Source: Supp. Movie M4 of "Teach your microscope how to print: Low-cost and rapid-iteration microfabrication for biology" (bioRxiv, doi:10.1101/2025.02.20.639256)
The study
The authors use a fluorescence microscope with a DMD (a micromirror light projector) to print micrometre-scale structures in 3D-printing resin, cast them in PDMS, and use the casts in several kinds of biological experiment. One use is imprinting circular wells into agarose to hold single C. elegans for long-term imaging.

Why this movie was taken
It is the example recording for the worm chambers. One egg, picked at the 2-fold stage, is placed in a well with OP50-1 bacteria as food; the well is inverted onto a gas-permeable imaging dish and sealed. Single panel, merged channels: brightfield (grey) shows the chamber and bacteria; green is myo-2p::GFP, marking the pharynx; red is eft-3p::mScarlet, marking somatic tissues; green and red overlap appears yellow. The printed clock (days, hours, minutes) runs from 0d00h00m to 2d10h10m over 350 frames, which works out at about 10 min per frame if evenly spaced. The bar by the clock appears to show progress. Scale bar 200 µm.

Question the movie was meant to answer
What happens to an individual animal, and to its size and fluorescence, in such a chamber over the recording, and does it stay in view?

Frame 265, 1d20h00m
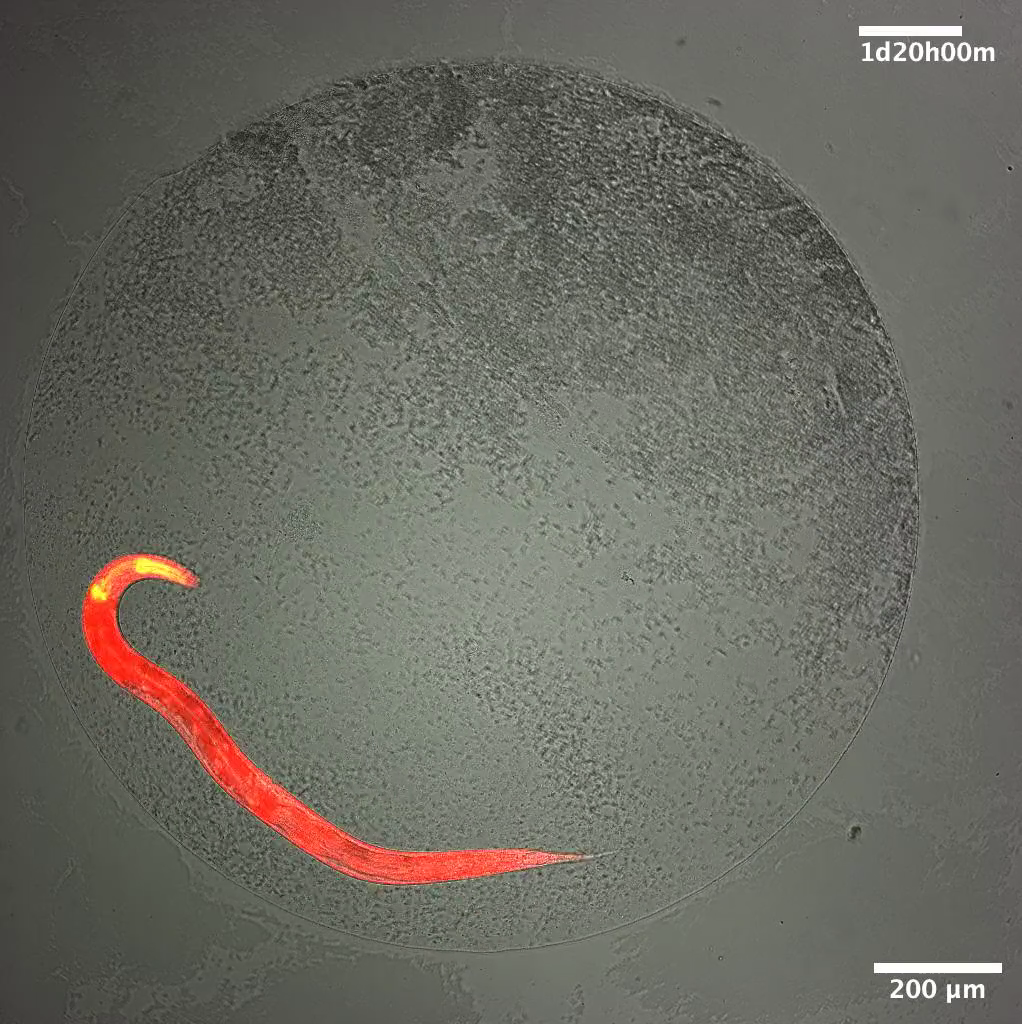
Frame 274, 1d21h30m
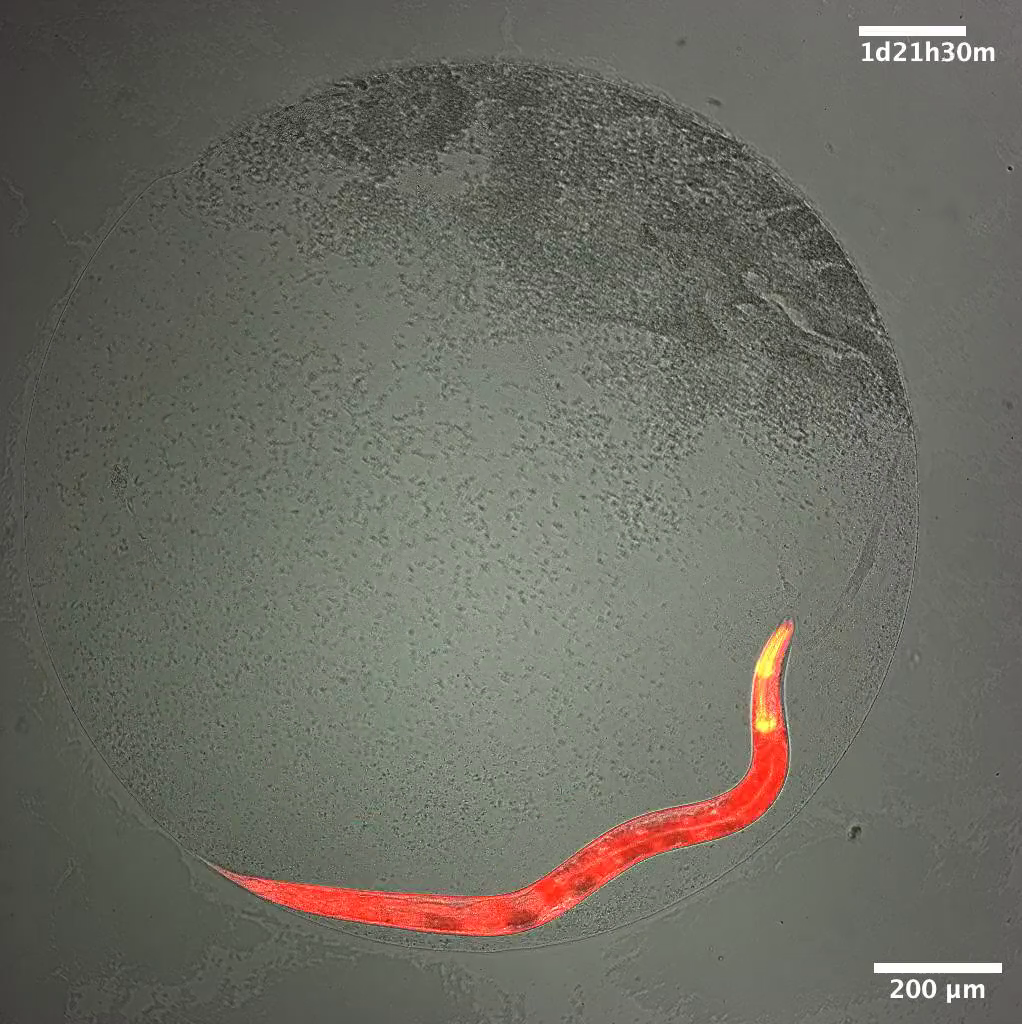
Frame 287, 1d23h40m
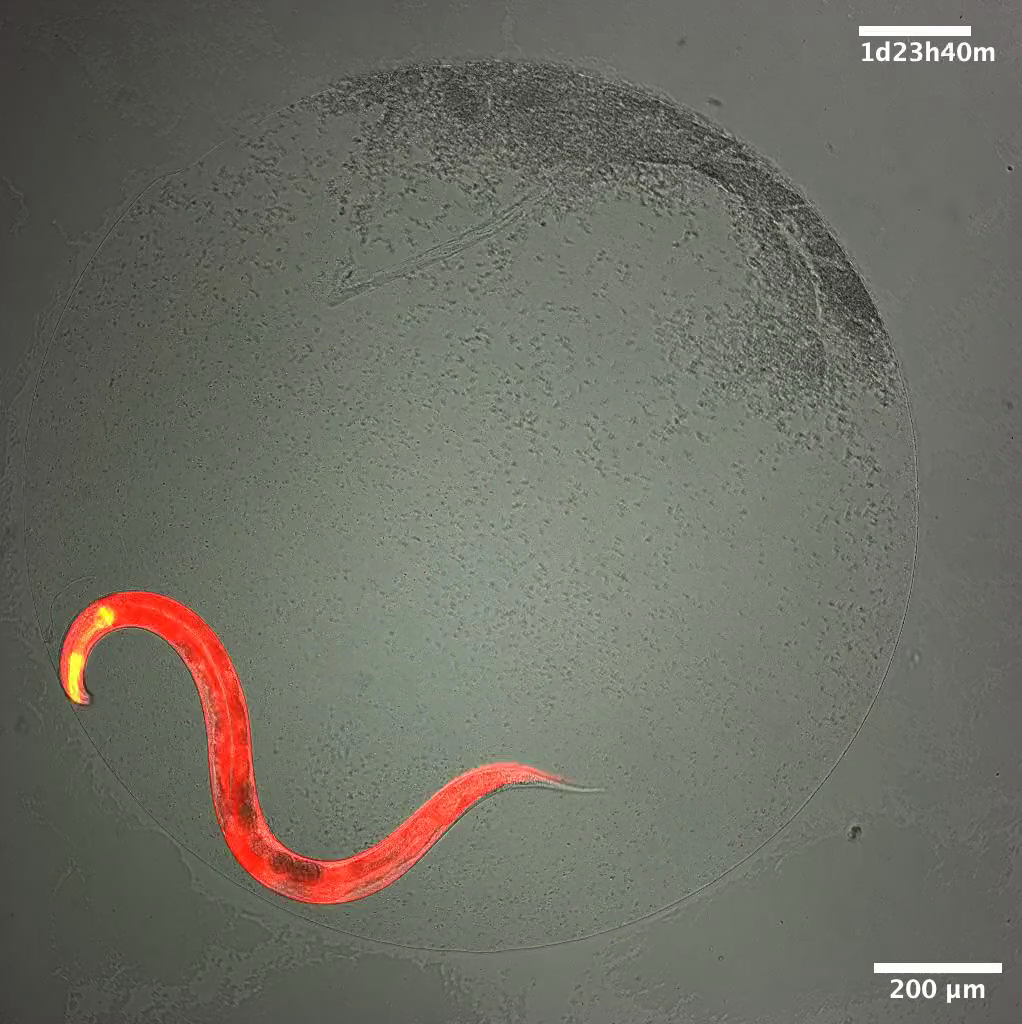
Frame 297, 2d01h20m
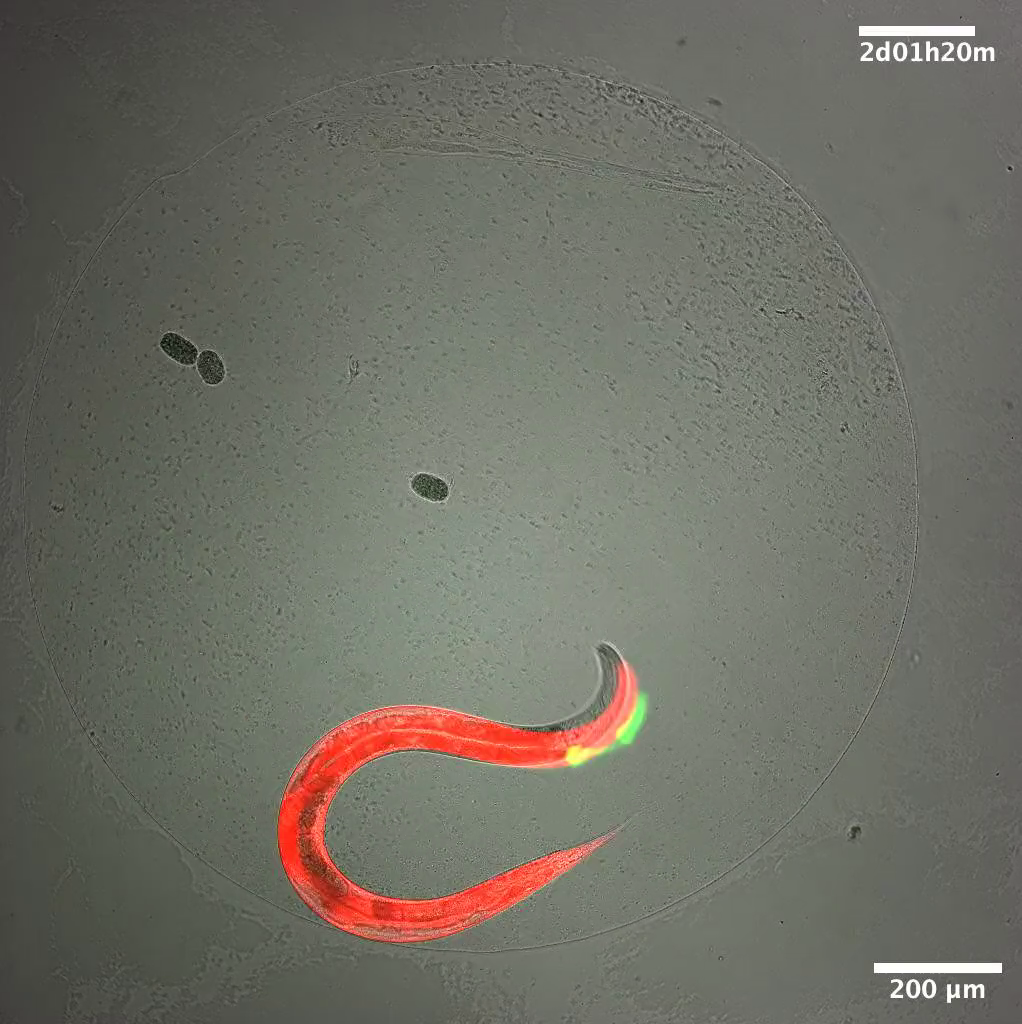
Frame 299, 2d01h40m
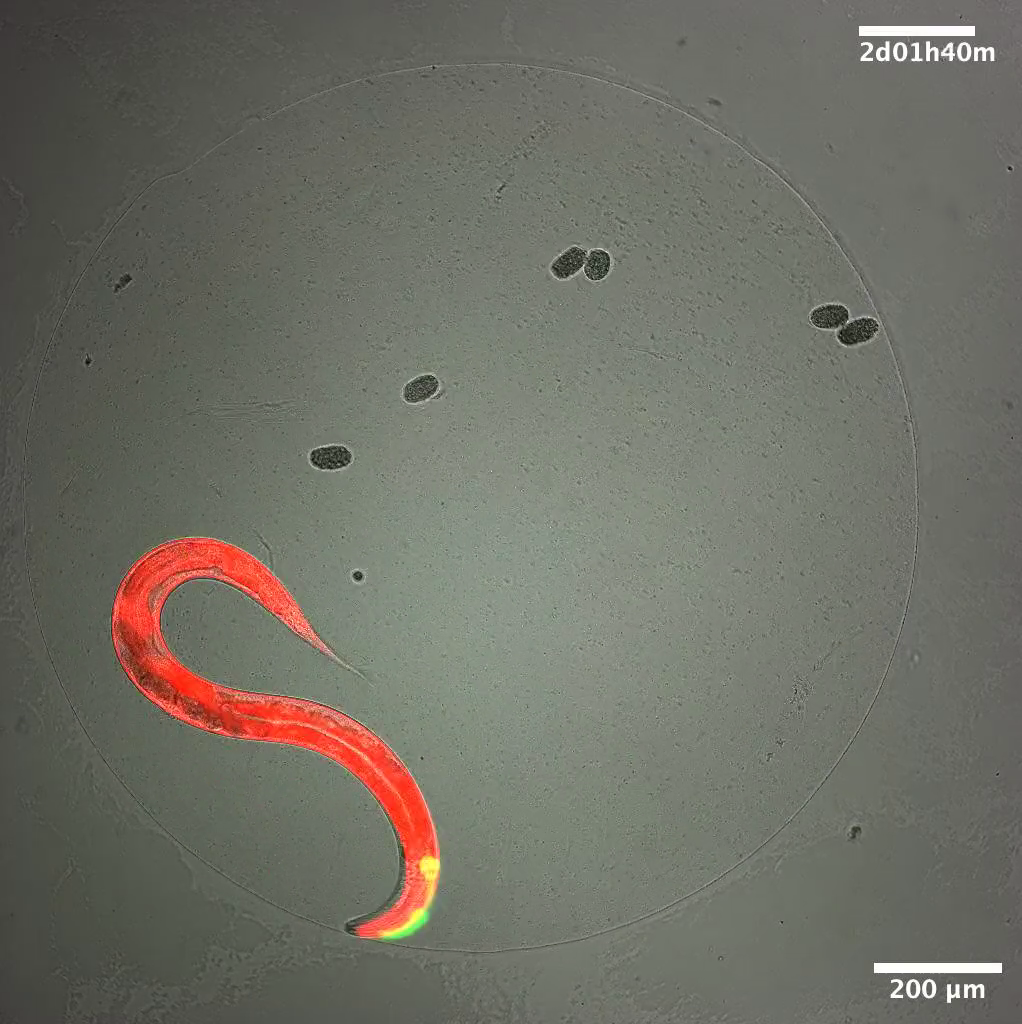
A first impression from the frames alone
Head movement between channel exposures becomes common as the food disappears. Frames: in most sampled frames up to 290 the three channels line up at the head, with an offset at 260 and a slight one at 280. From 297 clear head offsets appear at 297, 299, 300, 313, 316, 320, 331 and 333, while the trunk is usually better aligned. OP50-1 collapses at the start of that run. Inference: the sequential channels act as an accidental speedometer, recording a shift from slow grazing to vigorous head searching, which a 10 min interval would otherwise miss. Worms are known to change from dwelling to searching after food loss. If real, existing recordings of this type contain a second-scale behavioural readout.

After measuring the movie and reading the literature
Worm's head shifts between colours off food
In one worm filmed with one three-colour picture every ten minutes, the head sits in a different place in each colour in half of the pictures just after its bacteria run out (14 of 28) and in none of 190 earlier ones, so the short delay between colours happens to record faster head movement off food.

A worm growing alone in a sealed well was photographed every ten minutes in brightfield, red and green. If it moves between exposures, its parts appear in different places in each colour. The first reader saw this at the head in late frames and linked it to food loss. There is one animal, the channel delay is unpublished, and no inert-medium control exists, so cause and speed cannot be tested here.

The observation holds across the series. I measured how far the front of the green pharynx sits from the middle of the red body, in body widths. Offsets above 0.2 occurred in 1 of 190 frames with bacteria, 4 of 37 as food ran down, 16 of 28 just after it was gone, and 5 of 26 at the end. Counting green outside the red body gave 0/190, 3/37, 14/28 and 2/26 (34). Dropping incompletely segmented frames keeps the pattern (40). Synthetic shifts were recovered in small worms, shrunken late frames still gave detections, and fixed debris stayed within 0.1 px (11, 34, 20).

The best evidence about cause comes from the half-cleared well. In frames 262-296 the offset is larger where bacterial texture around the head is lower (rho -0.65, n=35). This survives holding frame number and wall distance fixed, changing the neighbourhood, leaving out any frame, and circular shifts (15, 20, 40). Frame number itself explains nothing there, so age alone is a poor account of the onset. The test was post hoc and only three or four offsets in that window are large; a simple two-group cut was not significant (20). No clear relation was found before it, in thicker bacteria, or after it, when food was gone everywhere (40). After 297 offsets were instead larger away from the wall.

The meaning is inferred. Worms are known to roam more and faster at low bacterial density (30), so faster head movement off food is expected, but a head freed from thick paste would look the same, and light-evoked withdrawal is not excluded. 'Searching' is unproven. 'Second-scale' is probably too slow: related papers give delays of 30-35 ms (22, 28). Offsets also weaken after frame 325 without food, so this is not a lasting switch.

I found none of this in the source paper's text, Fig. 1 or Fig. 5 (3, 5, 6, 24, 38). The companion paper treats the channel shift as something fast imaging should minimise (28). What is left as new is reading it as movement, in one worm.

The decisive test is to measure the offset in unreleased raw recordings with known channel order and delay, in worms whose food ran out at different ages, with high-rate bursts after refilling wells with bacteria or an inert medium of similar thickness.

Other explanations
1. Mechanical release: thick bacterial paste holds the head and a cleared film frees it. Same prediction for local texture; not separable here. About 30% as main cause. The late decline without food is not predicted by it, though starvation or fatigue could add that.

2. Age, size or start of egg laying (first egg visible about frame 290). Against: frame number adds nothing once texture is held (15), and offsets at 273, 282 and 289 precede the first visible egg. Still confounded with food loss after 297. About 10%.

3. Blue-light-evoked head withdrawal, masked by food or screened by bacteria. Channel order unknown and a sweep looks alike in both time orders. About 5-10%, not excluded.

4. Changed delay or exposure near 297. Against: steady intensities (20), regular printed clock, onset before 297, aligned frames within the run. About 3%.

5. Place in the chamber. Wall distance has no effect in 262-296 (rho 0.07, p=0.71) but does after 297 (0.48, p=0.0003) (40), so wall contact may restrain the head once food is gone. Not the cause of the onset.

6. Camera shift, drift or chromatic shift: excluded by debris (20). Small-worm insensitivity: excluded (11, 34). Selective frames on the reader's sheet: true, but the full count keeps the effect.

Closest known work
Nearest: PMC10661912 (opened, imaging Methods, 28), the companion growth paper. Same: microchambers, two-colour imaging of unrestrained worms, and the statement that imaging within 30 ms was crucial to minimise a shift between channels. Differs: a nuisance there, not read out or tied to food.
PMC2762077 (opened in passages, 30): worms roam more and faster as bacterial density falls, no dwelling off food. Same biology; differs in using trajectories on plates.
PMC9170734 (opened in passages, 22): 35 ms between colours, short enough to avoid substantial movement.
PMC5512614 (opened in passages, 23): larval microchambers, movement up to 50 um/s, some movement between slices.
PMC4814519 (opened in passages, 29): movement traits differ on and off a lawn; no head measure in passages read.
PMC4854516 (opened in passages, 37): head-bending amplitude off food; no food comparison in passages read.
Search openings only (18, 26, 32, 36): PMC10752585, PMC12310198, PMC13401234, PMC7252393.
Left as new: using the colour shift as a movement readout, and its frame-by-frame relation to local food in one self-emptied well.

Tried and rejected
First offset measure, a red skeleton extended straight past the nose, was biased by bent heads and failed on coiled worms (9); replaced by chord midpoints (11). Brightfield-red nose offset along the body was rejected as evidence of direction: before about 297 the brightfield mask merges with bacteria, and it is longer than red even in still frames (16). Brightfield-red trunk offset was unusable (16), so 'the trunk is better aligned' rests on the rear pharyngeal bulb and on eye inspection. The texture cut at 4 was not significant (p=0.21). Local texture showed no clear relation in 230-261 or 297-350 (40). A check failed on syntax and was rerun as 40. Forward movement and light-evoked withdrawal could not be told apart.

